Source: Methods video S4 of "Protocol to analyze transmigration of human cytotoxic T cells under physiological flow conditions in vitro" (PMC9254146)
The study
A protocol for filming human CD8+ cytotoxic T cells (CTL), isolated from blood, as they are flowed over a monolayer of human umbilical vein endothelial cells (HUVEC) in a plastic flow channel. In the standard assay HUVEC are inflamed with TNFα for 16-20 h, CTL rest overnight in culture, and shear stress is about 0.7-1 dyne/cm2. Individual CTL are followed by eye and their shape, movement and position relative to the monolayer are scored.

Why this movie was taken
It is a close-up example of one CTL for teaching the scoring. It is a single grey phase-contrast panel with no fluorescent marker. In this assay contrast is the readout: CTL above the monolayer look bright, and CTL beneath it look homogeneously dark, but flattened CTL on top can also darken for a time. The protocol records every 5-10 s for 15-30 min; the interval, treatment, flow direction and scale of this clip are not stated. No clock, scale bar or labels are visible in the frames supplied.

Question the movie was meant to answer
What do the shape, contrast and position of a CTL do over time after it contacts the endothelial monolayer, and does it cross, and if so by which route?

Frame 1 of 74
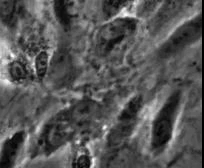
The floor of this flow channel is a living vessel lining: HUVEC spread into a confluent sheet, over which human CD8+ T cells (CTL) are carried by medium. From other work, TNFα makes such endothelium display E-selectin, VCAM-1, ICAM-1 and chemokines. A passing T cell is slowed by selectins and α4 integrins, then arrested when chemokine signals switch its LFA-1 and VLA-4 to high affinity. It flattens, polarises and crawls, probing for an exit either between two endothelial cells at a VE-cadherin junction or through one cell's body. The experiment asks whether one CTL takes such a route, using phase contrast to judge whether it lies above or below the sheet.

At the start, the endothelium appears largely continuous. Many HUVEC are elongated and overlapping, some with visible nuclei and granular cytoplasm, and their bright, thin borders make exact junctions hard to trace. No phase-bright, rounded CTL is evident on the central monolayer, so the key contact has probably not begun. A few compact, haloed cells lie at the left and lower edges; they could be contracted endothelial cells or leukocytes. The dark spindle shapes are large and nucleated like HUVEC, so darkness alone does not mark a transmigrated T cell here.

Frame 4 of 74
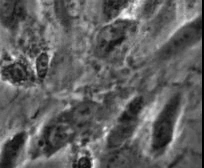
The endothelial sheet holds its arrangement, and no CTL has yet recognisably arrested on its central part, so these frames still serve as a baseline before a scorable contact. The elongated HUVEC keep their shapes and neighbours, with no new gap opening between them.

The clearest change is beside the compact cell at the left edge. The bright zone flanking it gives way early to dark, granular material continuous with the cell, which then persists. The cell may have spread, but such an abrupt change, followed by little further growth, fits better with a bright, raised or out-of-focus body moving off and uncovering cytoplasm already there. That body could have been a T cell carried by flow, but its outline is never resolved. The broad, granular body now makes an endothelial identity more likely for this cell.

Several dark spindle HUVEC also pale together without changing shape, probably a focus or illumination change, so a small shift in darkness cannot by itself be scored as crossing.

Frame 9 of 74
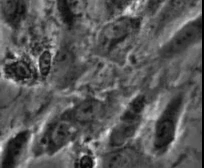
A T cell probably passes over the endothelium here without being captured. A very phase-bright, smooth oblong body appears beside the upper HUVEC in a single exposure (frame 7 only repeats frame 6) and is gone by frame 8, leaving no adherent cell behind. This brightness fits a CTL above the sheet. Its elongation may be motion blur along the flow rather than polarisation, since a crawling T cell would persist and change shape gradually. From other work, selectin and α4-integrin bonds last only seconds or less, so many cells touch or skim the endothelium without the chemokine-triggered LFA-1 and VLA-4 activation needed to arrest. Whether this one tethered briefly cannot be told.

The HUVEC underneath show no local response: they keep their neighbours, and no gap opens where the body passed. Central cell borders and several nuclei with nucleoli become crisper together, most likely because focus improved, so this is not junction remodelling. No scorable CTL has yet settled on the central monolayer.

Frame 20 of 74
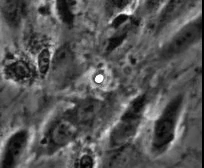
A CTL has now arrested on the central endothelium. It is in place by frame 14 as a round, intensely phase-bright body, so it sits above the sheet, and through frame 20 it shifts by only a fraction of its width, with no sustained crawling. The bright body at the upper edge in frames 12–13, a single exposure, may be this cell arriving. It lies nearly in line with the arrest site and with the long axis of the streaked body seen earlier, so flow probably runs from that edge. Unlike that earlier body, this cell resists flow, which in other work requires chemokine-triggered, high-affinity LFA-1 and VLA-4 binding ICAM-1 and VCAM-1.

By frame 20 its bright part has shrunk to less than half its earlier area and become slightly oval, with a greyer rim around it. The cell is probably beginning to flatten and spread. Early insertion into the endothelium could look similar, but nothing here shows crossing or its route.

The upper HUVEC's dark patches deepen again by frame 15. They were about as extensive in the first frames and faded in between, so a focus change explains them better than contraction or a T cell beneath it.

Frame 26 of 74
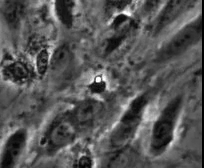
The arrested CTL spreads and then probably starts to push through the endothelium at the spot where it landed. By frame 21 a dark, thin skirt surrounds its bright centre. By frames 22–23 almost the whole cell is dark, over roughly one and a half times the area it covered when round, and only a small bright spot remains. Actin-driven protrusion on integrin adhesions probably powers this.

From frames 22 to 24 a second dark lobe grows on the lower side while the upper one shrinks, giving a waisted cell. By frame 26 the lower lobe is broad and pointed at one side. The bright spot regrows into a knob by frame 24, yet it never leaves the arrest point: it stays within about a tenth of a cell width of the same place while the dark parts shift around it.

A bright part pinned to the endothelium, with dark lobes moving past it, is what a cell would show if its last portion were held above a pore while the rest worked below. A uropod attached on top could also hold its place for a while, so crossing is likely rather than proven. Neighbouring HUVEC hold their positions, and no junction is resolved here, so the route remains unknown.

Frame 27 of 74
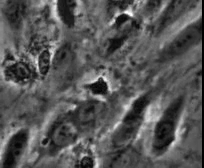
The CTL loses its last raised part, a step that most likely completes its passage under the endothelium. The bright knob of frame 26 is now a small dark bump with only a faint ring, still at the arrest point, so almost the whole cell is uniformly dark. The main body also extends its point into a longer, tapering process to the left, while the rest of the cell stays nearly in place relative to its HUVEC neighbours once a small shift of the whole field is discounted.

If the waist marked a pore, the knob was the trailing end being squeezed through, which in other work relies on myosin II contraction at the rear, while actin pushes the front forward. Alternatively, a uropod may simply have flattened on top. Even in the darkest frames before this a small bright spot remained, and this is the first frame without one, but only lasting darkness would favour crossing firmly. No gap or resolved junction appears around it, so the route stays unknown.

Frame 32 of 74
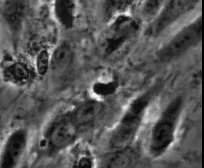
The CTL reverses its polarity and crawls the other way, while staying dark. At frame 28 a new lobe emerges on the side opposite the tapering process. By frame 29 that process has been withdrawn, and the new lobe broadens until the cell is bean-shaped at frame 32, displaced by roughly half its length past fixed granules in the endothelium. The process was therefore a short-lived probe. Probably, Rac-driven actin growth at the new lobe outcompeted the old one, while RhoA and myosin II pulled in the former front.

The small bump is absorbed and no bright cap returns. The darkness is also of the right kind: the cell's centre is now its darkest part, whereas in this protocol's companion example of a flat CTL still on top, a dark rim surrounds a grey centre and the cell later brightens. This strengthens the case that the CTL has crossed and is moving beneath the HUVEC. Bright zones beside its old rear and in its concavity could be phase halo or lifted endothelium. No junction or pore is resolved, leaving the route open.

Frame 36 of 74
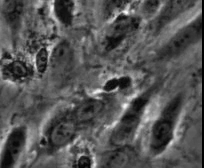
The CTL explores with two competing fronts and commits to one, squeezing forward through a narrow neck. By frame 33 it has extended one lobe from its upper side and a fainter one ahead, to the right. Both grow through frame 35, when the forward lobe becomes dark and round; by frame 36 the side lobe has been withdrawn and the forward one nearly matches the rear half in size. Actin-rich protrusions probably probe for the easier path, while myosin II contraction pushes cytoplasm, and perhaps the stiff nucleus, through the waist.

The cell stays dark throughout, further favouring a position beneath the HUVEC. A bright streak now stretches from near its former rear to its present one, so it is not just a halo travelling with the cell. It may be lifted endothelium or a cell border, though a trailing T-cell membrane is possible. The waist lies more than a cell width from the spot where the CTL arrested, and both lobes are equally dark. A tight spot under the sheet therefore explains it better than a pore, where the part still above should look different from the part below.

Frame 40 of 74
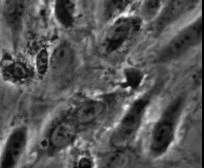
The CTL drains its rear half into its front through a narrow neck, then spreads that front into a fan. By frame 38 most of the cytoplasm, and probably the nucleus, has moved forward, leaving a slim tail. The neck stays almost fixed against the endothelium through frame 38 and shifts only slightly by frame 39. This suggests a tight spot in the cell's surroundings rather than a furrow moving with it. By frame 40 the tail has been pulled forward and thinned, probably by myosin II, while actin growth widens a front that grades from dark to grey toward its upper edge, as expected of a thinning lamella.

The rear half was already as dark as the front before it drained, so the neck is more likely a constriction beneath the sheet than a pore crossed only now. In other work, T cells crawling under endothelium pass mostly through gaps between its focal adhesions [PMC5810271], a plausible but unseen cause here. The bright streak stays behind as the cell leaves, so it is more likely endothelial than the trailing T-cell membrane I considered. No junction is resolved at the neck, so the route remains open.

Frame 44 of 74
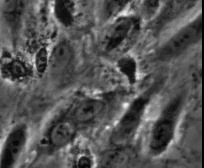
The CTL turns sharply, pulls in its tail and keeps migrating, now at roughly a right angle to its earlier path. By frame 41 the tail has shortened to a point and the fan has split into two fronts: a thin grey lamella at the top and a dark corner to the right. By frame 42 the right corner is gone and the cell has stretched toward the lamella. By frame 44 its broad, dark head has swung leftward over a narrow rear. As in its earlier choice between lobes, one actin-rich front probably wins while myosin II draws in the rest.

The losing corner lay along a bright line that partly persists after the cell leaves, so an endothelial edge may have deflected it. The whole cell remains dark while moving, strengthening the case that it is beneath the HUVEC, although a thin bright rim follows it and could be phase halo. No lasting gap appears at the former neck, and the route stays unknown.

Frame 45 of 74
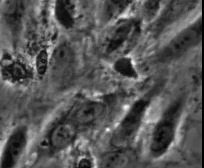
The CTL shortens its rear and completes the leftward turn, bringing head and tail into line along a new diagonal axis. Allowing for a small shift of the whole field, its head advances modestly to the left while the narrow tail of frame 44 is largely withdrawn. Its upper right flank also pulls inward, leaving a short point at the lower right as the new rear. Myosin II contraction and release of rear adhesions probably drive this, with actin growth at the rounded left front. The cell is now a compact wedge with no neck, so any constriction seems to have been passed.

The CTL stays uniformly dark with no bright cap, still favouring a position beneath the HUVEC. The rim brightens mainly along the flank it has just vacated; this could be phase halo or lifted endothelium, so it does not settle the level. Neighbouring HUVEC hold their places and no gap opens behind it, leaving the route unknown.

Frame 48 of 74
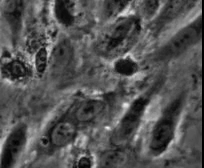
The CTL stops advancing and draws itself into a compact outline, giving up the diagonal polarity of frame 45, so that axis was only transient. Its left front pushes a little farther by frame 46 while the pointed rear persists. The rear is then absorbed into a broad oval by frame 47, and by frame 48 the left front has drawn back too, leaving a compact body with almost no net displacement among the HUVEC. Its footprint hardly changes, so it becomes rounder in outline without pulling up into a ball. Cortical myosin II probably now pulls evenly while front actin growth subsides, a pause in which the cell can choose a new direction. A small point at its upper side, inside a peaked bright rim, could be a new probe or a last attachment.

The CTL stays dark even when compact, and a cell held flat while it rounds fits confinement beneath the endothelium. HUVEC nuclei stay about equally sharp, so focus does not explain the darkness. No gap or pore appears, and the route stays unknown.

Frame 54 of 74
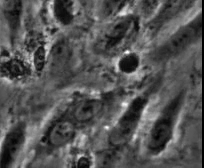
The CTL stays almost in place and keeps reshaping without committing to a direction, extending the pause seen at frame 48. The upper point is lost in an abrupt rounding at frame 50. The cell then elongates slightly, and by frame 52 puts out a small foot at its lower right. This foot shrinks at frame 53 and is gone by frame 54, leaving a nearly circular outline shifted only a fraction of a cell width up and to the right. Probably, brief actin-driven probes fail to stabilise while even cortical myosin II tension restores the round shape.

The round outline is now uniformly dark, whereas the round CTL that arrested on top was intensely bright. It also covers about 1.6 times the area of that bright cell, so it is a flattened disc, not a sphere. In other work, T cells under endothelium are flattened and cover more area than those crawling on top, because the space is tight [PMC5810271]. Since its centre is as dark as its edge or darker, this fits a position beneath the HUVEC better than a flat disc on top. A bright crescent along the left flank shrinks to a thin rim and an upper bead, which could be lifted endothelium, halo or a residual raised bit of CTL. No pore or gap reveals the route.

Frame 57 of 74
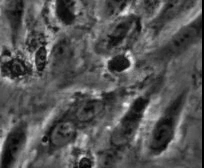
The CTL ends its pause, re-polarises and crawls leftward, more than half its own width past the endothelial granules once field drift is discounted. By frame 56 the round body has become an oval with a short point at the left, and by frame 57 the rear has caught up, leaving a compact, angular cell with a blunt front. Unlike the failed probes before it, this front is followed by the whole body. Probably, actin growth there became stable enough to bias the cortex, with myosin II drawing the rear in.

The bright crescent has switched to the right, again along the flank just vacated. Lifted endothelium that has not yet settled would explain this lopsidedness, though uneven phase halo could too. The upper bead stays nearly fixed to the HUVEC as the CTL leaves, so it is more likely endothelial, or a tethered remnant, than the raised bit of CTL I considered. Sustained darkness during renewed crawling still favours a position beneath the sheet; no pore or gap reveals the route.

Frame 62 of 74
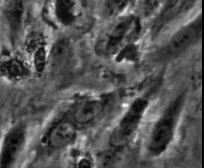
The CTL abandons its leftward crawl and turns toward the upper HUVEC, then follows that cell's lower flank to the right, so the front I called stable at frame 57 was only transient. By frame 58 small bumps replace the blunt left front along its upper side, and by frame 59 the body has followed them, tapering behind. At frame 60 a greyer, probably thinner lobe pushes up and to the right from a rounded, darker rear. By frame 62 most of the cell has flowed into this broad front, leaving a narrow tail. Actin growth probably shifts along the cortex where the HUVEC's thick body blocks the way, while myosin II empties the rear.

The lobe covers the site of the upper bead, which vanishes, making a tethered CTL remnant less likely. Bright zones again border mainly vacated flanks, fitting either lifted endothelium or halo. Continued darkness through this sharp turn still favours a position beneath the sheet, but no pore or gap shows the route.

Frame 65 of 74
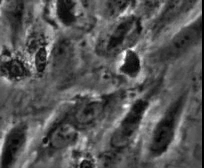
The CTL leaves the upper HUVEC's flank and turns down into the open area of endothelium below it, another reversal of direction. At frame 63 the narrow tail is nearly drawn in while the lower right side bulges outward. By frame 64 the cell is compact, and by frame 65 its lower end has pushed farther than its upper end has followed, giving a longer body with a new point at the lower left. Probably, myosin II pulls the tail's contents into the body while actin growth restarts on the side free of the HUVEC's thick body.

A bright crescent strengthens along the left flank and fills its concavity, and a bright spot follows the trailing upper end, so it is not a fixed endothelial mark. Lifted endothelium stretched over the CTL would fit both, as would halo around a thickening cell or a raised part of the CTL itself. The body stays very dark, still favouring a position beneath the sheet, but the route remains unseen.

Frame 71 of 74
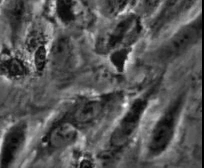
The CTL abandons its downward turn, crawls left, then swings back up against the upper HUVEC, so the lower end seen at frame 65 did not commit it to the open area. By frame 66 its left point has extended; by frame 68 the cell is stretched leftward, and at frame 69 a broad front pulls a slim tail. The tail shortens by frame 70, and by frame 71 the cell is a wedge with its wide side along the HUVEC's lower edge and a new point trailing below. Probably, actin growth shifts around the cortex while myosin II retrieves each tail. Its outline again follows that HUVEC's edge, supporting the idea of a physical barrier.

The bright zone moves from the upper flank to the right one, filling the tail's concavity on the way. Tented endothelium relaxing behind the CTL would explain this, though halo or raised CTL membrane could too. The body stays dark, favouring continued migration beneath the sheet, but no visible pore or gap identifies the route.

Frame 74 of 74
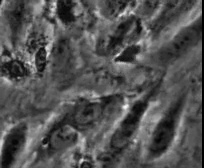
The CTL draws in its lower tail and slides up and to the right along the upper HUVEC's lower flank, so that flank again seems to guide it. By frame 72 the wedge has become a slanted oval with its front at the upper right. By frame 74 it is triangular, with a slim point trailing at the left and a flat lower side. Myosin II probably retrieves the tail while actin growth advances the right side.

The bright zone shifts to the lower side the tail has left, but a separate bright patch fills a notch on the right, ahead of the body. Relaxing endothelium alone therefore explains it poorly; halo or tented endothelium around a thick edge remain possible.

The CTL has stayed dark through every frame of crawling, rounding and turning since frame 27, with no bright cap returning. Crossing at its arrest site by frame 27, followed by migration beneath the sheet, is the best reading; the later neck was probably a tight spot there. No junction or pore was resolved, so the route cannot be scored here.

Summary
Inflamed endothelium captures passing T cells through selectins and integrins, and an arrested cell then looks for an exit (known from other work). Here the interval is not stated, and 13 of the 74 frames only repeat the one before, leaving 61 separate exposures, so events are given as frame numbers. A bright body, probably a CTL, passed in frame 6 without being captured. Another CTL arrested above the HUVEC by frame 14, round and bright. It spread and darkened at frames 21–23, became waisted by frame 24, and lost its last bright knob between frames 26 and 27. That bright part stayed pinned at the arrest point from frame 20 to 26 while dark lobes moved around it.

The CTL then stayed dark to frame 74. It reversed polarity (28–32), squeezed through a nearly fixed neck (35–39), turned sharply (41–45), rounded in outline and paused (48–54), then crawled with repeated reversals near the upper HUVEC (56–74). Competing actin-rich fronts, with myosin II retrieving the losing ones, probably drove these changes. The surrounding HUVEC largely kept their arrangement, and no lasting gap opened.

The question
The movie answers this in part. Shape and contrast are clear: the CTL is round and bright on top (14–20), spreads (21–23), is waisted with a bright knob (24–26), and is then persistently dark while crawling, elongating and rounding (27–74). Crossing is the best reading, at the arrest site and completed by about frame 27. Three findings support it: the pinned bright spot; a centre that is the darkest part of the cell, where the protocol's companion example of a flat CTL that had not crossed shows a dark rim around a grey centre and later brightens; and a dark round stage (54) covering about 1.6 times the area of the bright round stage, as expected of a cell flattened in a tight space [PMC5810271]. A cell flattened on top cannot be fully excluded, because phase contrast does not measure height. The route is not answered: no junction or pore was resolved. Spreading in place is, in this protocol's guide, often seen before transcellular crossing, but that is only a weak hint.

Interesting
1. The last bright part stayed within about a tenth of a cell width of one spot while the rest of the cell rearranged (20–26). The fixed position is fairly certain; that it marks the transmigration pore is likely but unproven. Confocal z-stacks with labelled VE-cadherin and CTL membrane would show the pore and whether it lies at a junction.

2. The neck (35–39) and the upper HUVEC's lower flank (60–62, 71–74) both seem to constrain the CTL. In other work endothelial focal adhesions obstruct crawling T cells [PMC5810271] and neutrophils [PMC8167051] beneath the sheet. Whether that is the cause here is a guess from one CTL. Imaging labelled focal adhesions, or changing their density, would test it.

3. After frame 44 the CTL travelled about six cell widths but ended less than one from where it began, whereas before that its path was much straighter. Neutrophils beneath endothelium likewise turn often and gain little distance, unlike those on top [PMC8167051]. The behaviour is clear, the cause is a guess: obstacles, local search, or loss of a directional cue once shielded from flow. Reversing flow, changing the basement matrix, or adding a chemokine gradient below the sheet could distinguish these.

